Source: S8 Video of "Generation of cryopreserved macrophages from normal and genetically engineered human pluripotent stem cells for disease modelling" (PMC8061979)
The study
The authors make macrophages from a human iPSC line (01279, healthy male donor) and from isogenic lines engineered to carry disease-associated mutations (SNCA A53T, GRN R493X, MECP2 knockout), and compare their markers, phagocytosis and cytokine release, live or after freezing and thawing.

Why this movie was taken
It is one of a set of phagocytosis assays, one per line and condition. This one shows thawed, previously cryopreserved macrophages with a hemizygous MECP2 knockout (a Rett syndrome model), plated at 15,000 cells per well of a 96-well plate and given pHrodo Red-labelled S. aureus bioparticles 24 h later. Single panel: phase contrast (grey) overlaid with red fluorescence. pHrodo becomes brighter at acidic pH, as in phagolysosomes, so red reports internalised particles. IncuCyte S3, 10x, one image about every 2 h for 6 days; printed clock from 0d 1h 39m to 6d 0h 0m. Scale bar 400 µm; field 1.75 x 1.29 mm.

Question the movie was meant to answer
Do these thawed cells take up the particles, and how do the red signal and the cells change over six days?

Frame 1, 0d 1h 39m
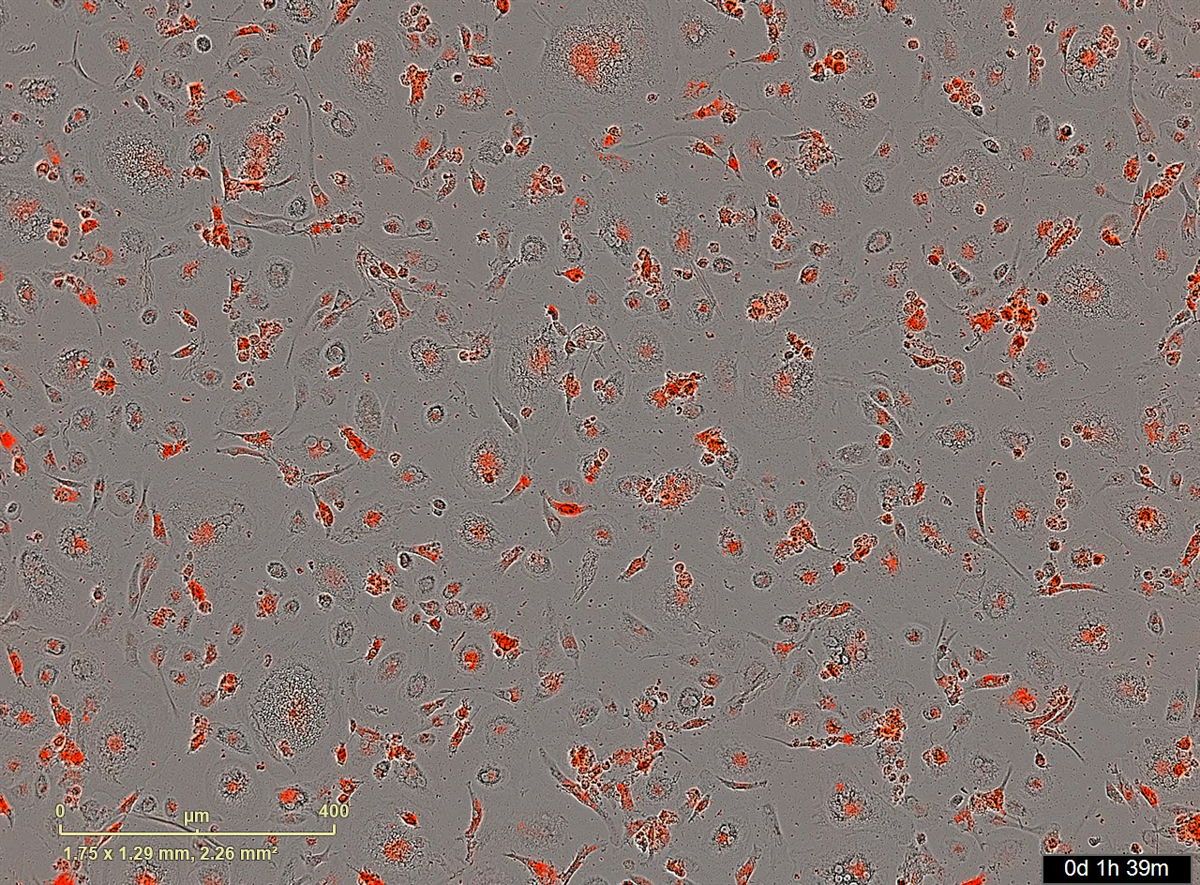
These are human macrophages made from iPSCs that lack MECP2, a chromatin-binding gene regulator, and they have been frozen, thawed and replated. Macrophages normally bind bacteria through surface receptors and wrap them in actin-driven membrane. They then mature the phagosome by pumping in protons and fusing it with lysosomes. pHrodo reports that acidification, so the assay asks whether uptake and acidification survive the knockout and freezing, and how the cells handle this cargo over six days.

By 1 h 39 min uptake is already well under way: most cells carry some pHrodo signal, while the small dark specks between them, probably unbound particles, stay largely non-fluorescent. In spread cells the signal gathers near the cell centre, as expected if phagosomes are carried inward along microtubules toward lysosomes. Spindle-shaped cells and clumped, rounded cells look brightest, though their thickness concentrates the signal, so they need not have eaten more.

The population is mixed. Small round, elongated and flat cells lie among a few giants more than 100 µm across with densely granular or vacuolated cytoplasm, possibly products of cell fusion. Some cells remain dim, so loading is uneven. Without a control line here, none of this can be assigned to MECP2 loss.

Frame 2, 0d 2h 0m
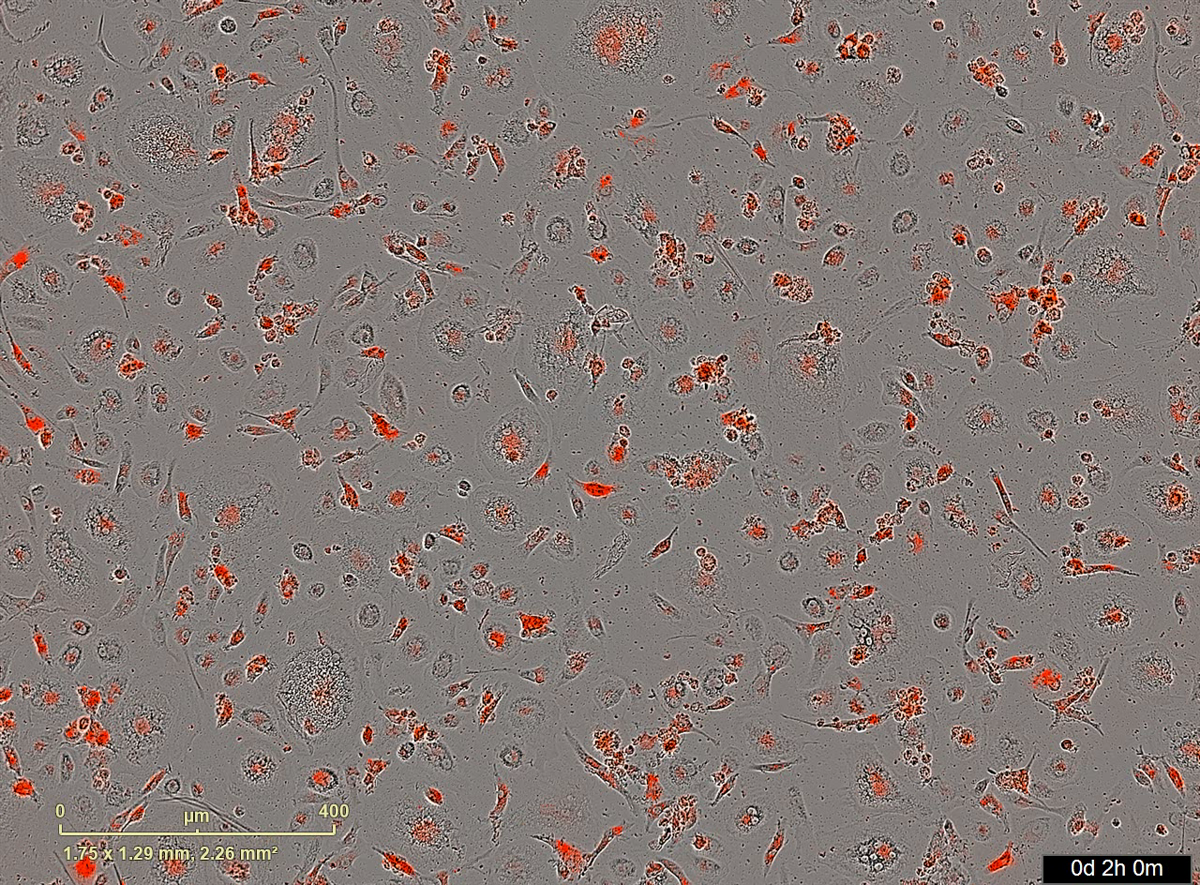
The macrophages hold an already acidified load and remodel their edges, with no clear new wave of uptake in these 21 minutes. Cells that were bright stay bright, dim neighbours stay dim, and non-fluorescent specks still lie between them. In other macrophages phagosomes can acidify within tens of minutes, so a large synchronous wave of new uptake should have begun to show. Slow continued uptake, balanced or too small to see, remains possible.

The smaller cells change most: one elongated, loaded cell spreads into a three-cornered shape, and a compact one lengthens, probably through actin-driven protrusion and contraction. Cargo evidently does not immobilise them. The giants keep their outlines and their granular interiors, with pHrodo still near the centre, as expected if acidic compartments are held there. The whole field is offset between the two images, so that shared displacement is not migration.

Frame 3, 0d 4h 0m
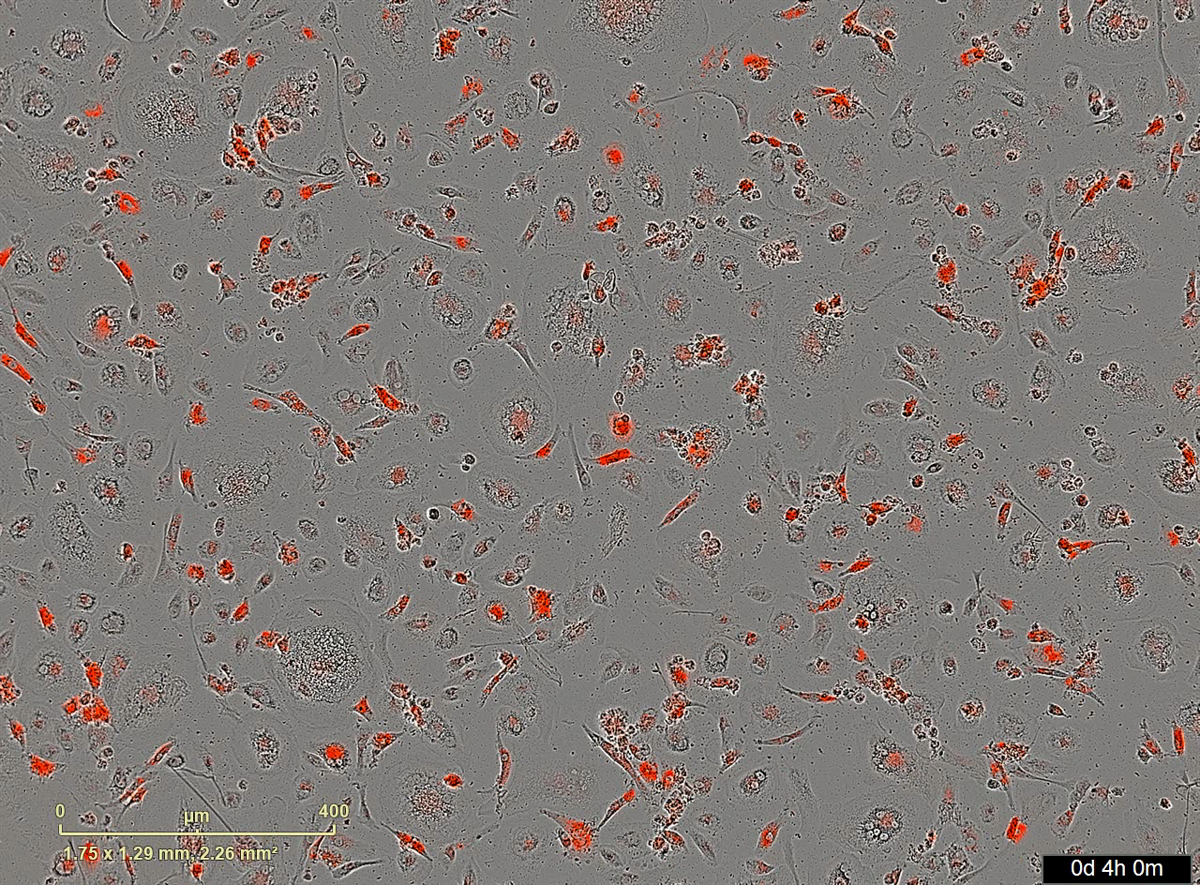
The macrophages are now diverging in how their acidified cargo reads out. Over two hours many broad, flat cells and giants lose much of their central pHrodo signal, as do some rounded clumps, so the total positive area shrinks by about a sixth. Compact and spindle-shaped cells go the other way: they stay bright and more of them become strongly bright, the area of intense signal growing by roughly 15%. The dimmed giants keep their outlines and granular interiors, which argues against wholesale death or lysis. They may be digesting the particles and dispersing the dye, or their phagosomes may be less acidic. The diffuse background between cells also falls steeply in this interval and exaggerates the dimming of thin cells, and display saturation could mask dimming in thick ones. Digestion is therefore only a guess.

Specks still lie between the cells at about the same density, so cargo is not exhausted. The gain in compact cells could be late uptake, further acidification of particles already inside, or rounding that concentrates them.

Motility continues under load: a three-cornered, pHrodo-positive macrophage draws out into a long, narrow cell whose process reaches toward a loaded neighbour, probably by actin-driven protrusion. The common upward displacement is again a field offset.

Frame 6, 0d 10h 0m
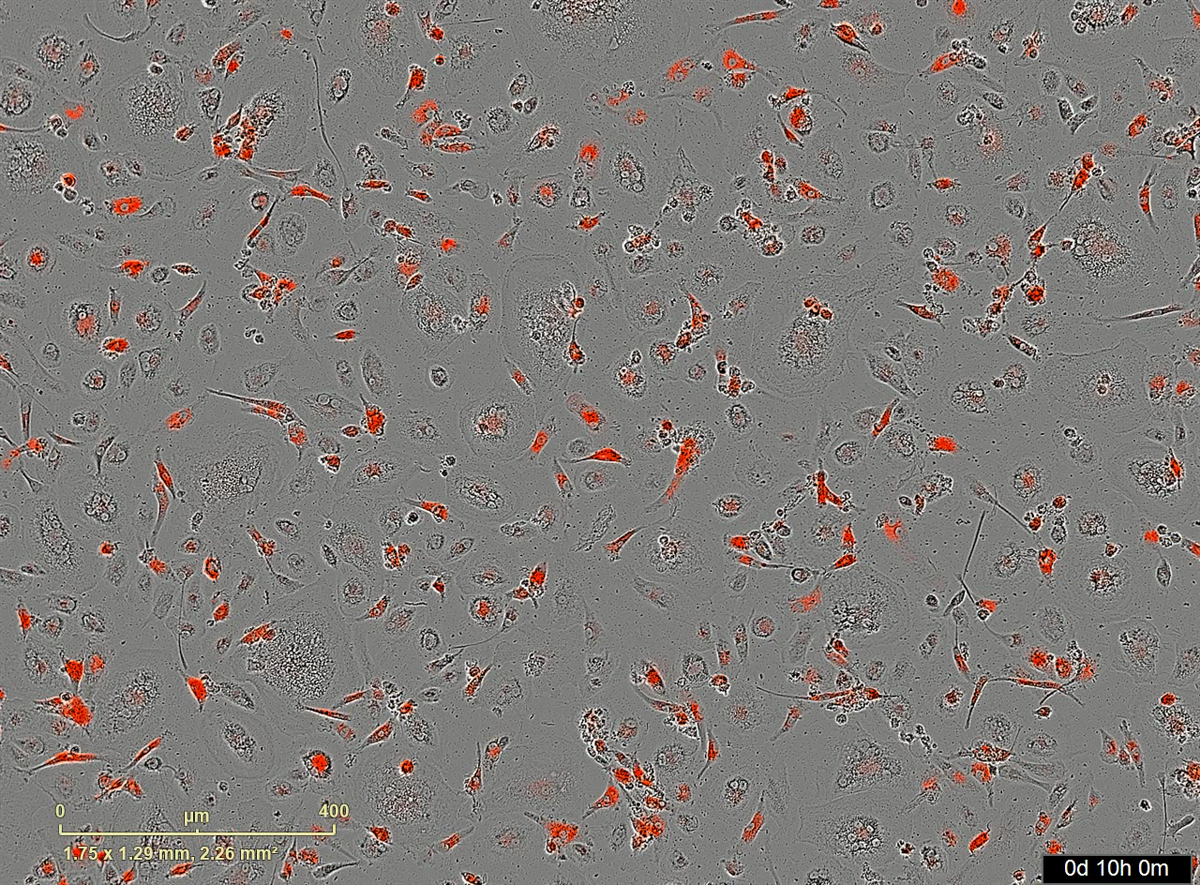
The compact macrophages keep gaining acidic signal while the split in loading persists. The area of intense pHrodo grows by about a fifth between 4 and 10 h, nearly all of it by 8 h, as more compact and spindle-shaped cells become strongly bright. In mouse macrophages fed the same kind of particles, signal levelled off after about 5 h [PMC5012892], so this could be the tail of uptake and acidification; contraction that concentrates the cargo could add to it. Several giants keep only traces, their granular interiors and outlines intact. Because this dimness lasts, a momentary focus change explains it less well. Degradation, weaker acidification or lower background remain possible.

One clear gain is in the cell at the foot of a long, thin process, which brightens between 4 and 6 h and then stays bright. Specks remain between cells.

Motility stays active. Two loaded spindle cells come to lie side by side by 8 h, and other bright cells stretch along a giant's margin without visibly fusing. In the centre, a rounded, vacuolated clump gives way to a drawn-out, loaded mass, through one cell spreading or several rearranging. No widespread detachment or lysis appears, so the load is tolerated so far.

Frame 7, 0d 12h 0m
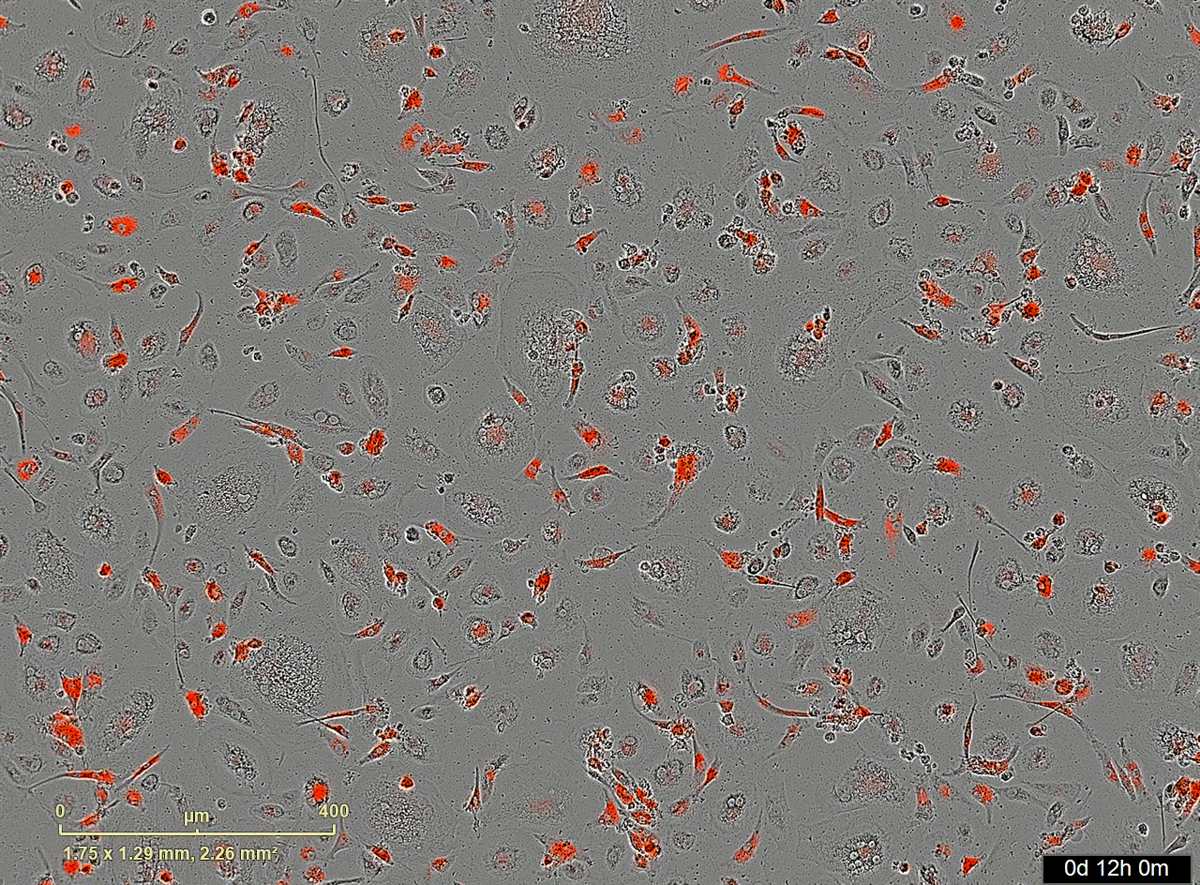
The macrophages hold their acidified load almost unchanged over these two hours, so most activity is in the cytoskeleton. pHrodo stays strong in compact and spindle-shaped cells and weak in the giants, whose granular interiors and outlines persist, with no population-wide gain or loss.

Loaded cells switch between stretched and contracted shapes. Beside a giant, one of two overlapping spindle cells rounds up while its partner stays drawn out and looks dimmer; just below, a rounded loaded cell lengthens. Actomyosin contraction and actin-driven protrusion probably drive these opposite changes. Because rounding thickens a cell and spreading thins it, brightness here need not track acidification. The cell at the foot of the thin process becomes blockier and stays bright, keeping the contraction explanation for its earlier rise possible.

Two thin loaded cells now cross at another giant's edge, but contact alone does not show fusion or cargo transfer. No widespread detachment or lysis appears.

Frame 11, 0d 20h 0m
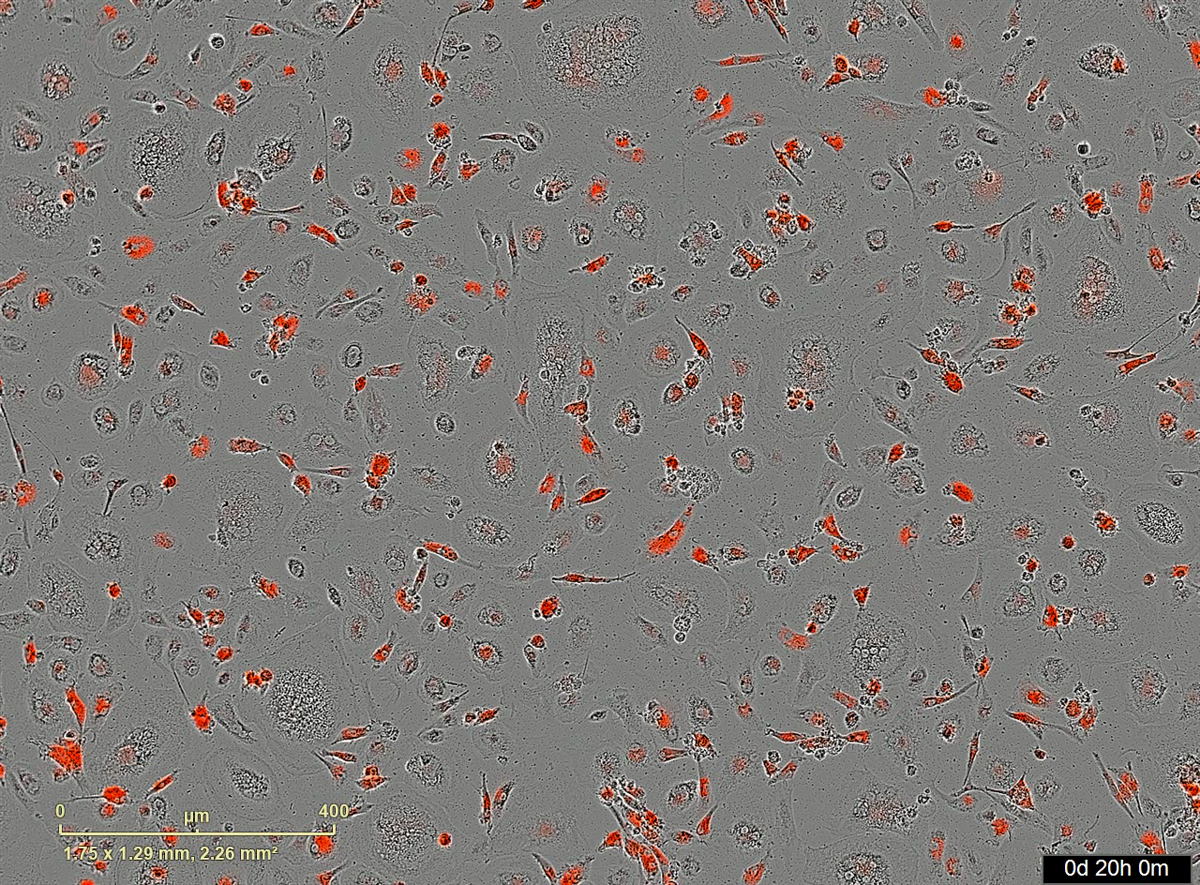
The macrophages keep their acidified cargo through these eight hours while separating from one another and changing shape. Beside one giant, overlapping loaded spindle cells come apart by 16 h and end as short, distinct bodies, so that contact was transient and not fusion. Nearby, an elongated cell withdraws its long process by 16 h and flattens into a disc with a weaker, diffuse pHrodo centre. Thinning of the cell probably explains some of that dimming, although dye degradation or a higher phagosomal pH remains possible.

In the centre, a drawn-out loaded cell parts from a vacuolated clump that keeps little signal, so the mass seen there at 10 h held several cells.

A few giants, including the one at the top edge, now show faint pHrodo grains among their vacuoles. They may be acidifying new cargo, but slight focus changes could also reveal this. Most cells remain attached and intact.

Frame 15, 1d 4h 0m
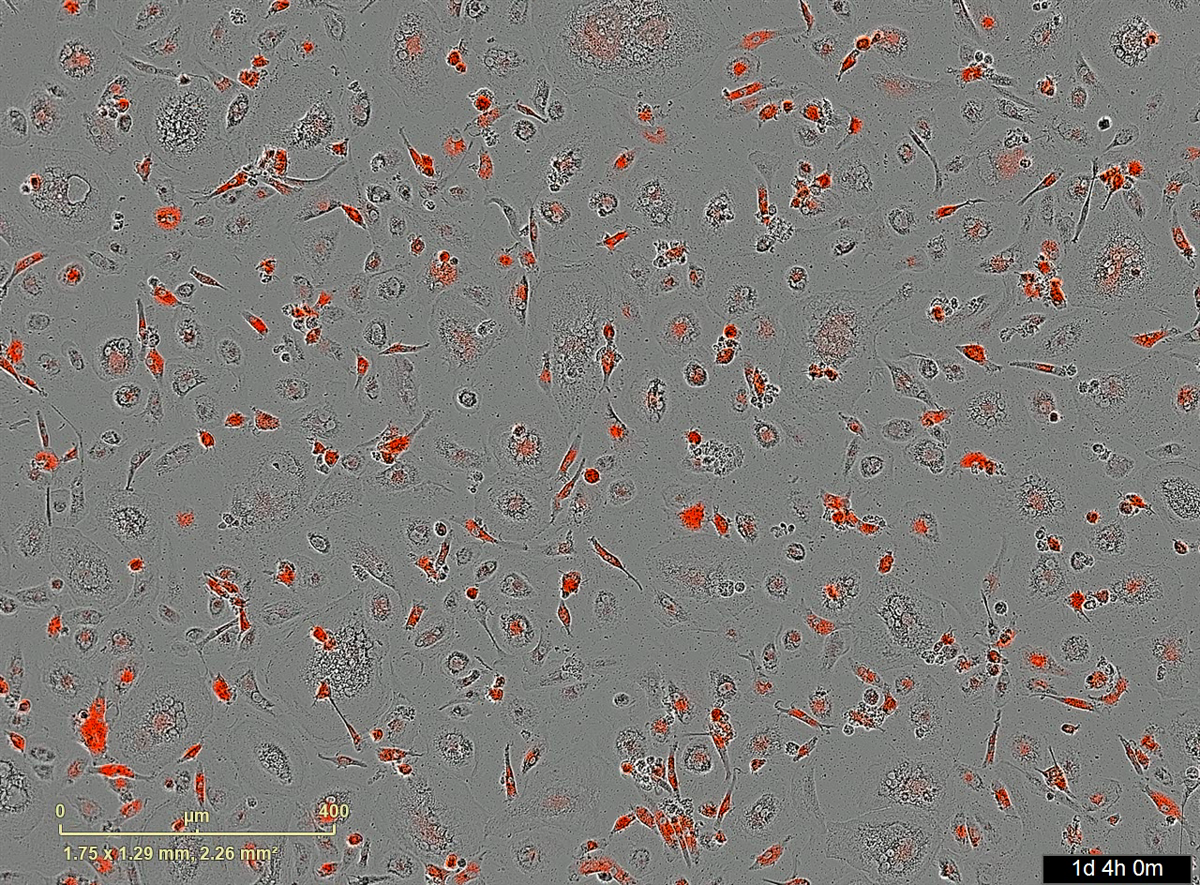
The giant at the top edge is regaining acidic signal, with pHrodo spreading through its vacuolated interior, clearer from 24 h onward. Its persistence over successive time points makes the focus explanation I raised at 20 h less likely. The cell may be acidifying newly eaten particles or debris from other cells, or delivering older cargo into more acidic lysosomes; rising signal alone cannot separate these. The large giant near the right edge keeps a patchy acidic centre but does not clearly brighten, so recovery is not general.

A loaded cell riding on a giant near the left edge leaves a mark on it. At 26 h the small pHrodo-positive body lies over the giant's granular cytoplasm; by 28 h a body like it is some 60 µm away on the far side, and a clear, pHrodo-negative patch roughly 30 µm wide sits within about 20 µm of its old place. The patch could be a thinning or opening in the giant's cytoplasm where the smaller cell had pressed, or a large vacuole.

Smaller loaded macrophages remain mobile elsewhere. Beside the densely granular giant, bright cells at its margin come to overlie its body by 26 h, and a spindle cell reaches it from the opposite side by 28 h. They remain distinct, so this is contact or crawling over, with no engulfment or fusion shown. Most cells stay attached.

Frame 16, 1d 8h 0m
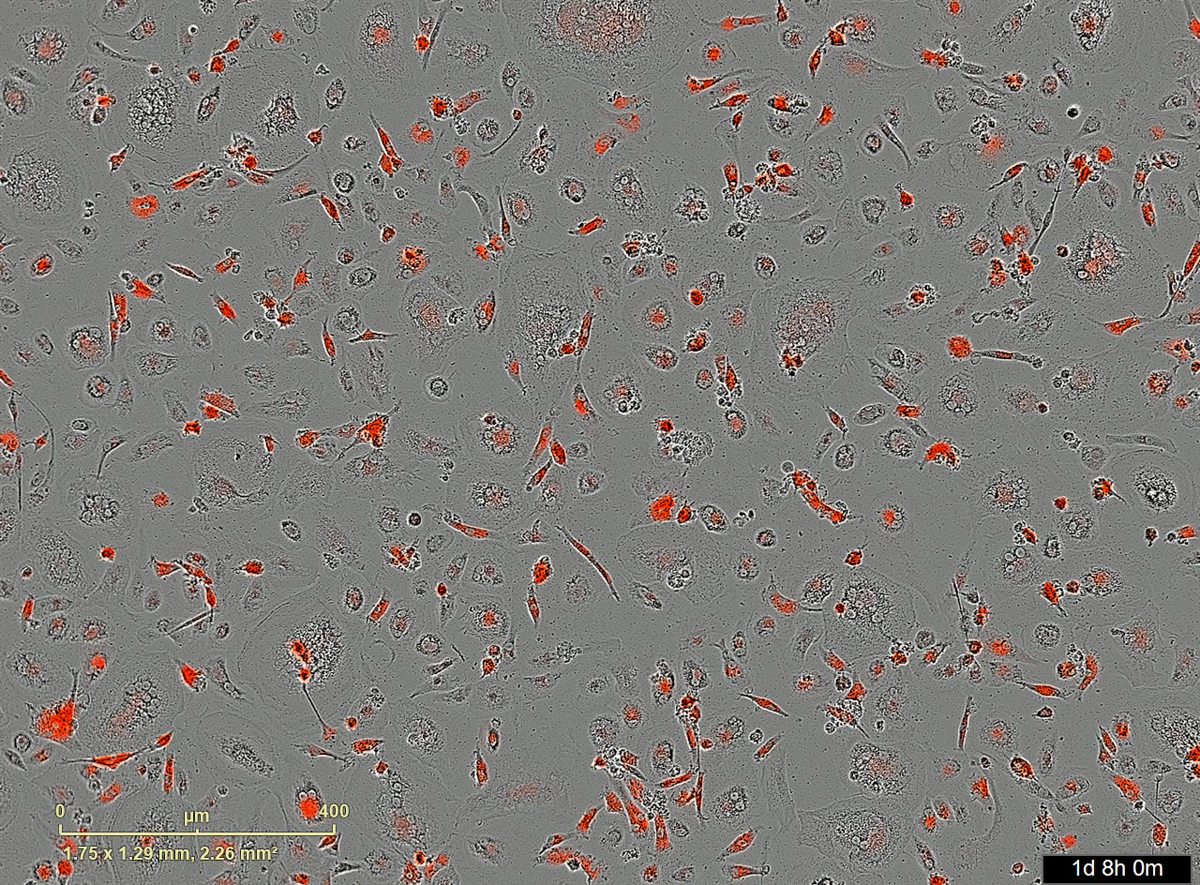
The macrophages hold their acidified load while their membranes and cell-cell arrangements keep turning over. In the left-edge giant, the clear patch of 28 h is no longer visible and granular cytoplasm fills its place. It was therefore transient, either a gap left under a departing cell that closed again or a compartment that emptied, divided or flattened, rather than the start of lethal swelling.

The two loaded cells on the densely granular giant crawl further over it and now lie end to end on its body. The lower one rounds up while keeping a thin process anchored at its far end, probably through actomyosin contraction against a persistent adhesion. Both outlines stay distinct, so engulfment is still not shown. Elsewhere, two loaded neighbours come to lie against each other along a straight boundary, and a large, bright elongated cell broadens into a spiky body with one long process.

The top giant keeps its diffuse pHrodo signal, supporting lasting acidification there. No population-wide gain in signal or cell loss appears.

